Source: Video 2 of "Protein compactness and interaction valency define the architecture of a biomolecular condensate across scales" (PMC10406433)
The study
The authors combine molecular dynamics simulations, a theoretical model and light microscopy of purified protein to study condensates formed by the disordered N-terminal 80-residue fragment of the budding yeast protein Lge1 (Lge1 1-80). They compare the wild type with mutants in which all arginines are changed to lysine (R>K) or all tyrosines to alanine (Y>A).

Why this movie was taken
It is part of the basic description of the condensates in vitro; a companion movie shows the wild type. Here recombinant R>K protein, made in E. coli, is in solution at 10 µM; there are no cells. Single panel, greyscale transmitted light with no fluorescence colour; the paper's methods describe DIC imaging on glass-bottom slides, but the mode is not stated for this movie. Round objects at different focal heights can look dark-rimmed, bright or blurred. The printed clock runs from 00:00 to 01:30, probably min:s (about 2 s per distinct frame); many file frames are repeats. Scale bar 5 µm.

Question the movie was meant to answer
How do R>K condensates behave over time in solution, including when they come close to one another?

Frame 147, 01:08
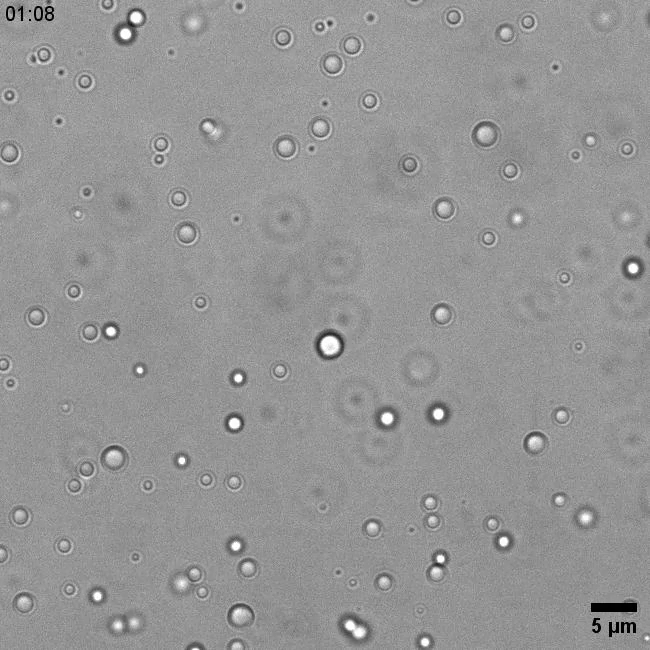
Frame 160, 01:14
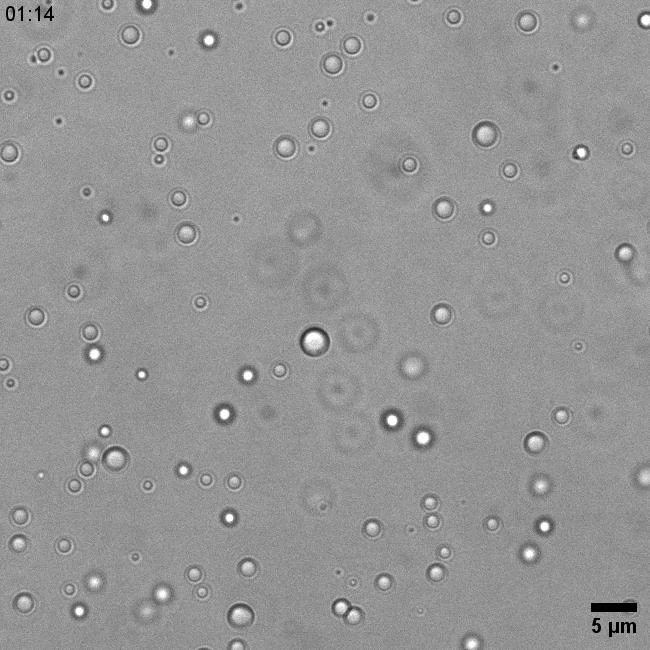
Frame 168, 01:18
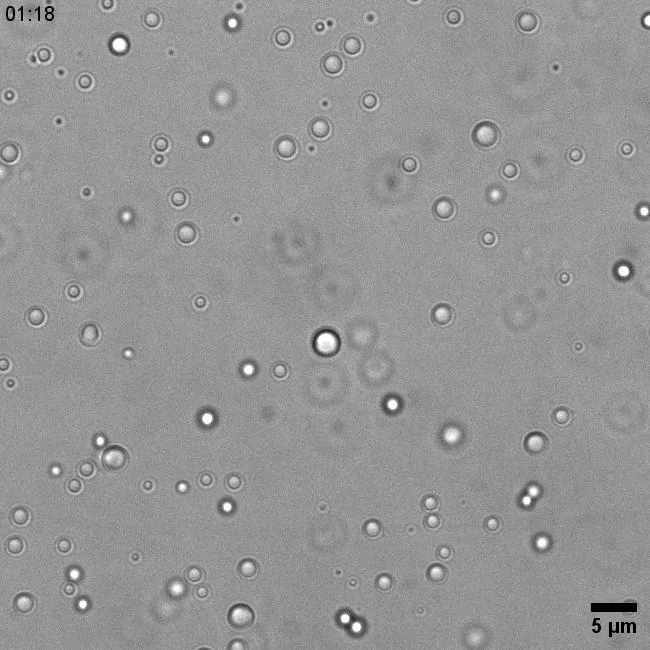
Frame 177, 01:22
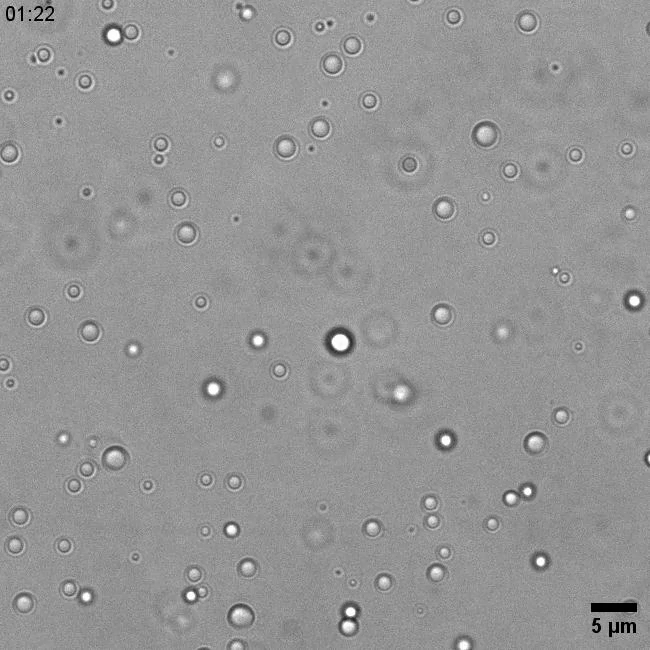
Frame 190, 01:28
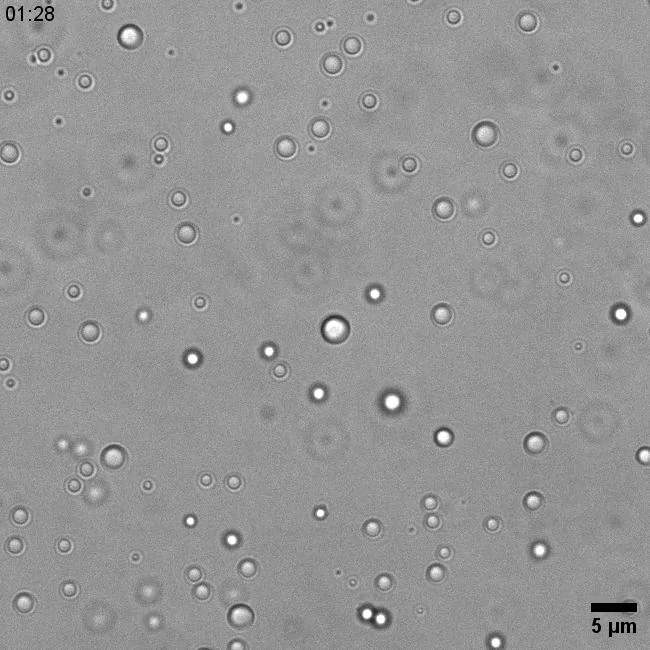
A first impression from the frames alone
A bound but unfused R>K doublet turns and drifts as one unit for over 20 s. Seen: from about 01:06 to 01:30 two similar droplets keep a centre spacing near 1.6-1.7 µm (apart from a defocused moment at 01:08). Their shared axis turns repeatedly, they change focus together and the pair drifts almost 2 µm in the last interval. Meanwhile other pairs fuse and round within seconds. Inference: two unlinked Brownian droplets should separate or change spacing over this time, because single droplets here often move 1 µm or more in 2 s. The surfaces are therefore probably held in a shallow attraction while a film or charged surface layer blocks coalescence. This would be a state of adhesion without fusion inside an otherwise liquid population. It may matter for a lysine-rich, positively charged surface. The background does not explain it.

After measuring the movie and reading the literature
Two droplets stuck together without merging
In a movie of liquid protein droplets, one freely drifting pair (1 of 30 close pairs detected) stayed together at about contact distance for at least 24 seconds, tumbling as a single body without merging, while three other pairs merged within about four seconds of visible contact; why this pair did not merge is unknown.

What cannot be settled comes first: this movie cannot test why the pair fails to merge, and there is one pair. It is 1 of 30 mobile close-pair chains detected in the R>K movie, against 0 of 106 in the wild-type movie. The detector recovered the same doublet in 20 of 20 trials when it was pasted into wild-type frames, but these counts are too small to show a difference between variants.

The doublet itself is real. Two similar droplets near the bottom edge stay together from at least 66 s to the last frame at 90 s. Over 13 independent images their spacing never exceeds 1.76 µm and from 74 s averages 1.65±0.06 µm without shrinking. At 68-72 s it looks shorter, down to 1.09 µm, while the partners are at different focal heights. I read this as tilting of a dumbbell, though the fits are weakest there. The pair turns by up to 89 degrees and drifts up to 2.0 µm between frames, so it is not fixed to the glass. Edge measurements are compatible with contact but allow a gap of up to about 0.3 µm.

Isolated droplets in the movie step 1.23 µm rms per 2 s. In a simplified simulation of non-attracting spheres, 0 of 20,000 pairs stayed together for 24 s at the measured mobility, and 1 of 20,000 at less than half of it. Another R>K pair came close at 22-28 s and separated. A link or attraction is therefore well supported for this one pair.

All three R>K fusions I examined frame by frame were round within about four seconds of visible contact. The doublet's failure to merge is thus unusual here, but I did not census every fusion. A charged, lysine-rich film is only an idea. Arginine to lysine keeps formal charge, polylysine droplets in another system fuse rapidly, and three settled wild-type pairs stay in apparent contact unfused for about 18 to 50 s, although glass may pin them. A gelled partner or a tiny link also remains possible.

The passages of the paper I read describe normal fusion and no unfused doublet; the figures of R>K droplets show no contact times. Delayed coalescence is a known theme, through surface charge or slow sticker exchange in simulations. What remains new is one instance. A salt series, two-colour droplets and fast z-stacks over many pairs would test the cause.

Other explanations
1. Unlinked droplets close by chance. Against: 0 of 20,000 simulated pairs at measured D, 1 of 20,000 at less than half of it; over about 30 encounters that is about 0.2% or less. For caution: a simplified model, and 2 of 4,000 survive at about 15-fold lower mobility. One other R>K pair stayed close for 22-28 s and then opened. About 1%.
2. Overlap at different heights. Against: spacing and relative focus change as in a tumbling dumbbell. About 2%.
3. One or both partners gelled, aged or non-condensate. For: this is 1 of 30, so an odd particle is natural. Against: both look like neighbouring droplets; paper FRAP shows slow but nearly complete R>K recovery over about 1,000 s, on other, labelled droplets. About 25%.
4. A thin bridge or tiny linking particle. A wide liquid neck should have rounded in seconds as in the three fusions seen; a sub-resolution link cannot be excluded. About 10%.
5. Repeated frames or display effects. Against: 13 distinct images, settled neighbours stay still. Below 1%.

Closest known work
Nearest opened: PMC11053090 (passages): measures condensate surface charge and says higher zeta potential could make condensates more stable against fusion. Same: delayed fusion of condensates as an emulsion-stability problem. Differs: other systems, no bound doublet. PMC7360371 (opened, passages): simulated sticker-spacer clusters with satisfied valencies do not coalesce readily; simulation only. PMC11788481 (opened, passages): simulated two-condensate fusion with kinetic arrest from slow sticker exchange; simulation only. PMC7492283 (opened, passages): polylysine/nucleotide droplets fuse rapidly, which argues against lysine itself blocking fusion; different system. PMC8758715 and PMC10611757 (not opened, seen in searches): interfacial clusters stabilise condensates; Tau arrests condensates. Left as new: only this single mobile unfused R>K Lge1 doublet. The search covers open titles and abstracts, so absence is weak evidence.

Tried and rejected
R>K-specific effect: not supported (1 of 30 against 0 of 106 chains; settled WT pairs unfused). Central R>K pair as a second bound doublet: rejected, spacing opens again at 46-50 s before contact at 52 s and fusion by 54-56 s. Pair near (258,430), 22-28 s: close for 3-4 frames, opens to 2.06 µm and separates. The six other two-frame R>K chains are brief or include passing pairs. Rotational diffusion as proof of rigidity: not discriminating; independent droplets at this spacing would give a similar value. Exact gap: not measurable. My first null under-diffused the pair centre (0 of 6,000 beyond 14 s at D 0.17-0.25; up to 1 of 6,000 at 24 s for D=0.08); corrected in a check with the same conclusion. The first edge script failed, rerun in a check. Automated settled-pair list contains specks and halos; R>K settled neighbours such as (430,510), 1.98 µm apart for 90 s, look close but contact was not established, so they are not counted.

